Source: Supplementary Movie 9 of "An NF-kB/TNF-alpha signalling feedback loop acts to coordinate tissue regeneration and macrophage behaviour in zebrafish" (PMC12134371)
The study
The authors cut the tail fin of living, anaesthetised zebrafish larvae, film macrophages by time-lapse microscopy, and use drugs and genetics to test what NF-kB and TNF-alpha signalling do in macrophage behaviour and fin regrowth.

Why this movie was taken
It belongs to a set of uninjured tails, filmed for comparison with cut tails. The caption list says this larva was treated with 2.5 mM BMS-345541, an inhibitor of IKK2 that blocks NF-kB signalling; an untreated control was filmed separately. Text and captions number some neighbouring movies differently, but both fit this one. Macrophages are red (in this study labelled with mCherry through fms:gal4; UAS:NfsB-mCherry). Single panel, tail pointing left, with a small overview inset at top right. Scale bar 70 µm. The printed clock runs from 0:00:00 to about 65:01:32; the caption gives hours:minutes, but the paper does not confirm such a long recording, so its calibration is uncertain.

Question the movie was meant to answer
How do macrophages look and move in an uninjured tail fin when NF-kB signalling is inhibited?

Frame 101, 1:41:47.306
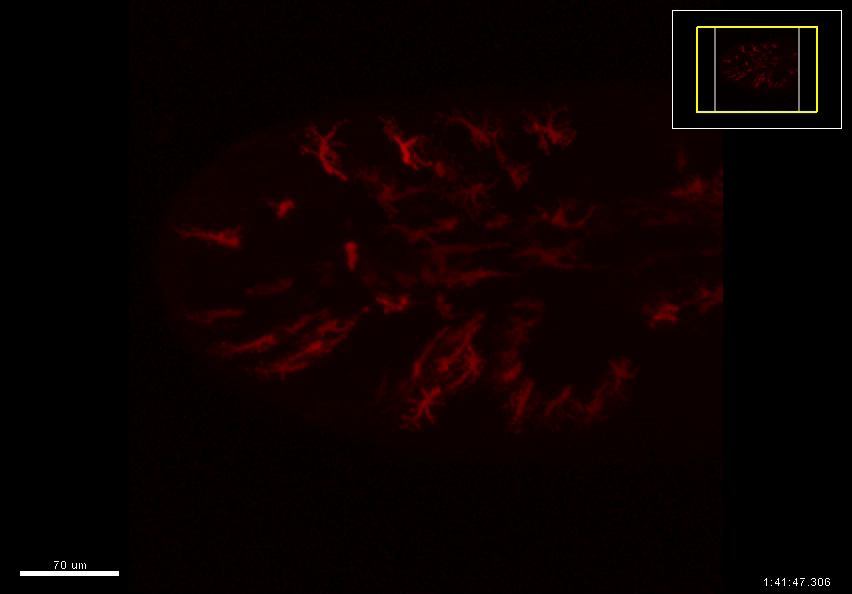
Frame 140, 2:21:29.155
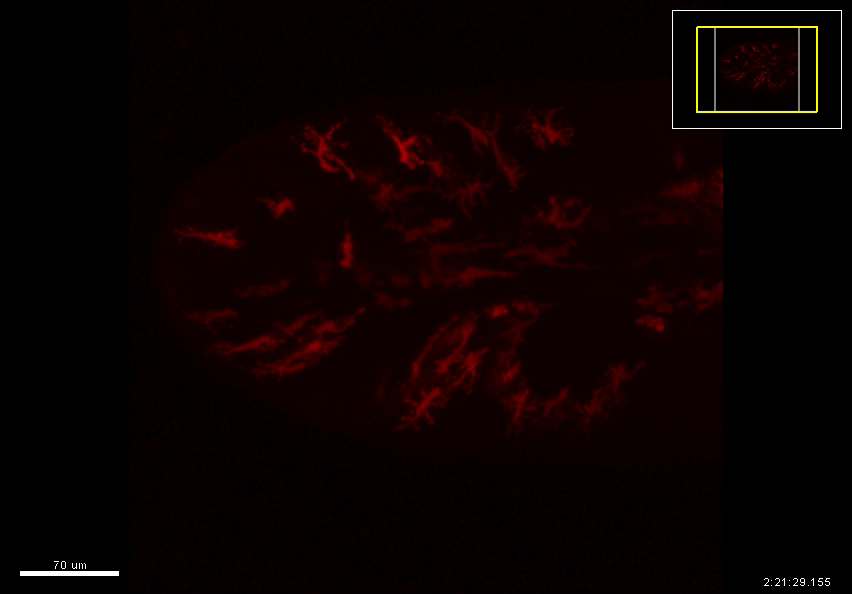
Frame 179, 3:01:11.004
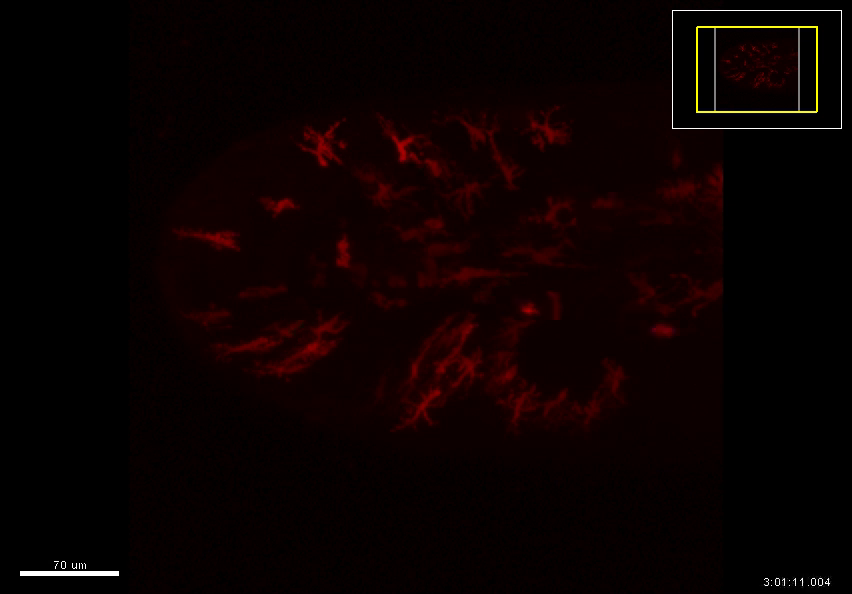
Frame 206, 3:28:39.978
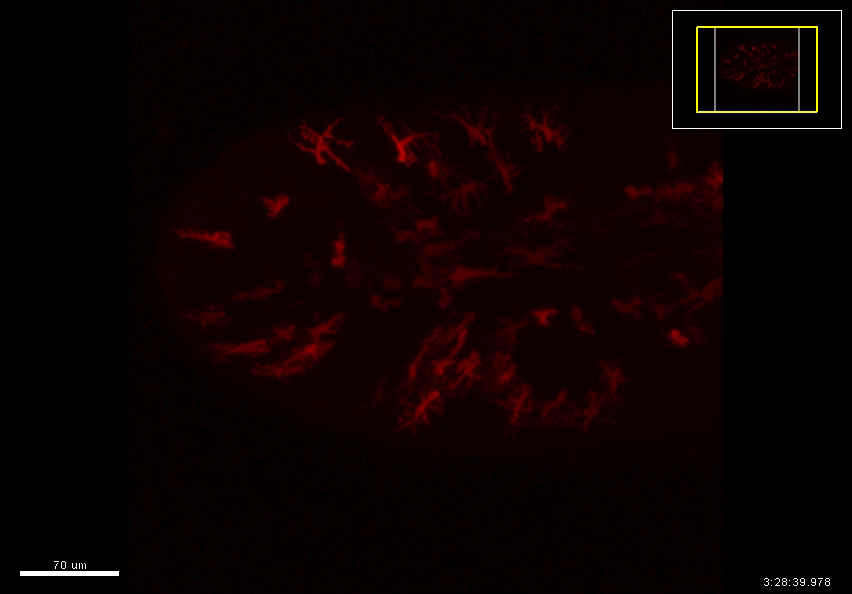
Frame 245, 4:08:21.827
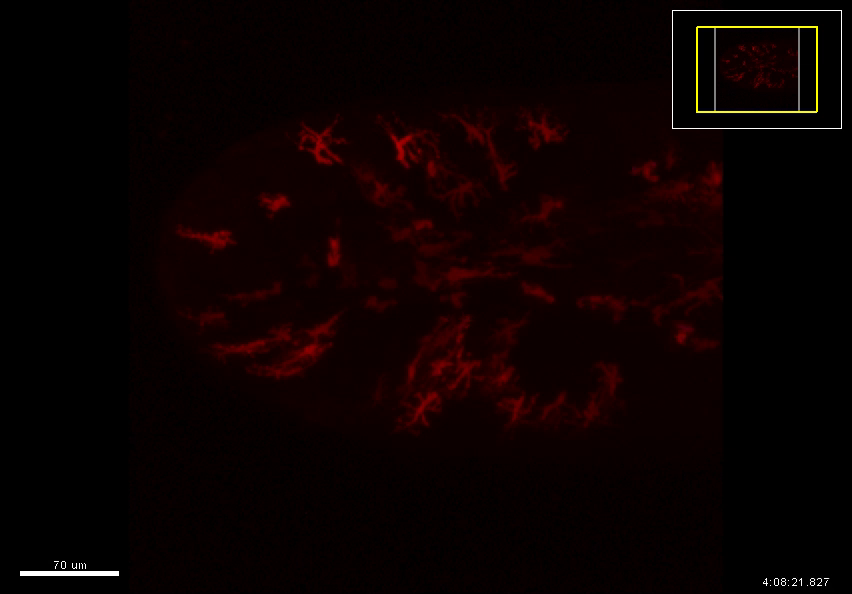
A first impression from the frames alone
Mobile cells reuse one straight lane, and the late line of cells lies almost on it. Seen: from about 1:26 the bright crawler backtracks, apparently passes the branched group (about 1:53-2:21) and continues trunkward along one nearly straight axial strip. Its dimmer neighbour, the cell coming the other way after 4:03 and the returning rod use the same strip. At 4:55-4:59 several compact cells stand in a row on its trunkward continuation. In the isolated 65:01 image, the roughly 155 µm line of elongated cells has nearly the same lateral position and overlaps the tipward part of this strip. Inference: a hidden track (vessel wall, muscle or notochord border, nerve, matrix seam) may channel macrophages, so wandering could be nearly one-dimensional with reversals rather than a free search of the sheet. The notes treat the trajectories and the late line separately. Caveat: the larva may have been repositioned or refocused before the last image.

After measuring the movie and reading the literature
Tail macrophages shuttle along axial tissue edges
In one uncut zebrafish tail treated with an NF-kB blocker, three followed roaming macrophages spent most of the later film moving back and forth in one narrow band beside the axial tissue, a route already drawn in the paper's own track plot, although two of the three began outside it and the later line of cells matches it only partly.

No structural marker, depth information or second treated fish is available, so a hidden physical track cannot be tested here. What can be tested is how the cells move.

Most labelled cells in this uncut, inhibitor-treated tail stay in place. Three roaming cells on the lower side were followed by hand. Once there, all three move mainly along one strip: scatter about a straight line is 4.8 um over 203 um, with four to seven reversals each. A line fitted to two cells predicts the third to within 4-7 px on average. Drift is negligible.

The confinement is not complete. Including the opening frames, the bright crawler lies within 12 px of the lane at 12 of 24 positions, the rod at 14 of 24, and the dim cell at 20 of 20. The crawler's sideways spread over the whole film is then only marginally below chance (p=0.048), although steps remain axis-directed in all three (p=0.003 or less). The crawler also cannot be followed securely past the branched cells near frame 133, and the cells occupy mostly neighbouring stretches.

The first reader did not mention a second band on the opposite side of the axis. One cell advances along it, with axis-directed steps (p=0.005) but unremarkable lateral spread (p=0.08). Two bands suggest the edges of the axis rather than one seam.

In the untreated control, moving signal below the axis is concentrated to the same extent (0.45 against 0.47 within 7 um of the best line). One control crawler beyond the axis tip wanders in two dimensions. Nothing points to the drug, in line with the paper's non-significant comparison.

The late line has nearly the same slope and lies about 7 um off, but an offset that small arises by chance in 5-14% of placements. It overlaps the lane only in part, and only 4 of 21 objects fall near it. After a printed 60-hour jump and strong compression, a shared track is possible but unproven.

The source paper already draws these tracks: Supplementary Fig. 4B appears to be this larva mirrored, with two axial bands, uncommented in the text and legends read. PMC7604347 reports that macrophages crawl on axial vessels, mainly the cardinal vein, in uninjured and cut larvae. What is left as new is the tail-tip location and the reversals of three cells in one fish. The finding is partly real, ordinary, and best settled with a vessel reporter in the same movie.

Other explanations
1. Open gap between fan cells and axial cells, no special substrate (0.2). For: the band follows that gap. Against: it continues beside the largely cell-free oval.
2. Chance or selection from few cells (0.12). For: hand-picked cells, independent-step null, weaker p over the full film. Against: step ratios remain p=0.003 or less in all three.
3. Lateral-line strand (0.08). For: macrophages crawl on it (injured neuromasts). Against: expected near the horizontal midline (established knowledge), whereas bands lie on both sides.
4. The drug creates the lane (below 0.05). Against: equal concentration in S8, 0.45 against 0.47; paper finds no speed or directionality difference without injury. Freer roaming of one control cell is in a region with no mobile cell in S9, so not comparable.
Separate claim, the late line marks the same track (0.25): near-equal slope and 7 um offset for; chance 0.055-0.14, partial overlap, 4 of 21 objects, 60 h printed gap against.

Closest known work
Nearest: PMC7604347 (opened). Neutrophils and macrophages crawl on outer (abluminal) vessel surfaces; both predominantly use the CV (cardinal vein) in uninjured and tail-cut larvae, n=10 per group, and macrophages use the parachordal lymphatic and dorsal vessel more after injury. It also says only macrophages patrol the trunk musculature at rest. Same: lengthwise axial routes in uninjured larvae. Differs: trunk near the cloaca, vessel reporter, no NF-kB inhibitor. Left as new: only the location at the tail tip and the repeated reversals of three cells, with no structure identified.
PMC9285731 (opened): patrol with frequent turns and crawling on the lateral-line strand after neuromast injury.
PMC6413720 (opened): resting speeds of peripheral and haematopoietic-tissue macrophages in intact tails; no lanes in the passages read.
PMC12134371 (source, opened): plots these tracks without comment.
Other search results were seen only as titles and openings.

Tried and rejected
Automatic trackers fragmented the lane cells; replaced by hand-seeded centroids and path tracking. The first randomisation began at frame 60 and so left out early off-lane positions; repeating with them weakened it. My first impression that the control band is broader was not borne out by the concentration measure: 0.45 against 0.47. Background imaging showed no structure under the band. Cell-by-cell registration of frame 300 failed for lack of matching cells; only outlines compared. Movie scale bar (70 um) and Supplementary Fig. 4 bar (100 um) seem inconsistent, so micrometre values are uncertain by about a third or more; ratios are unaffected.

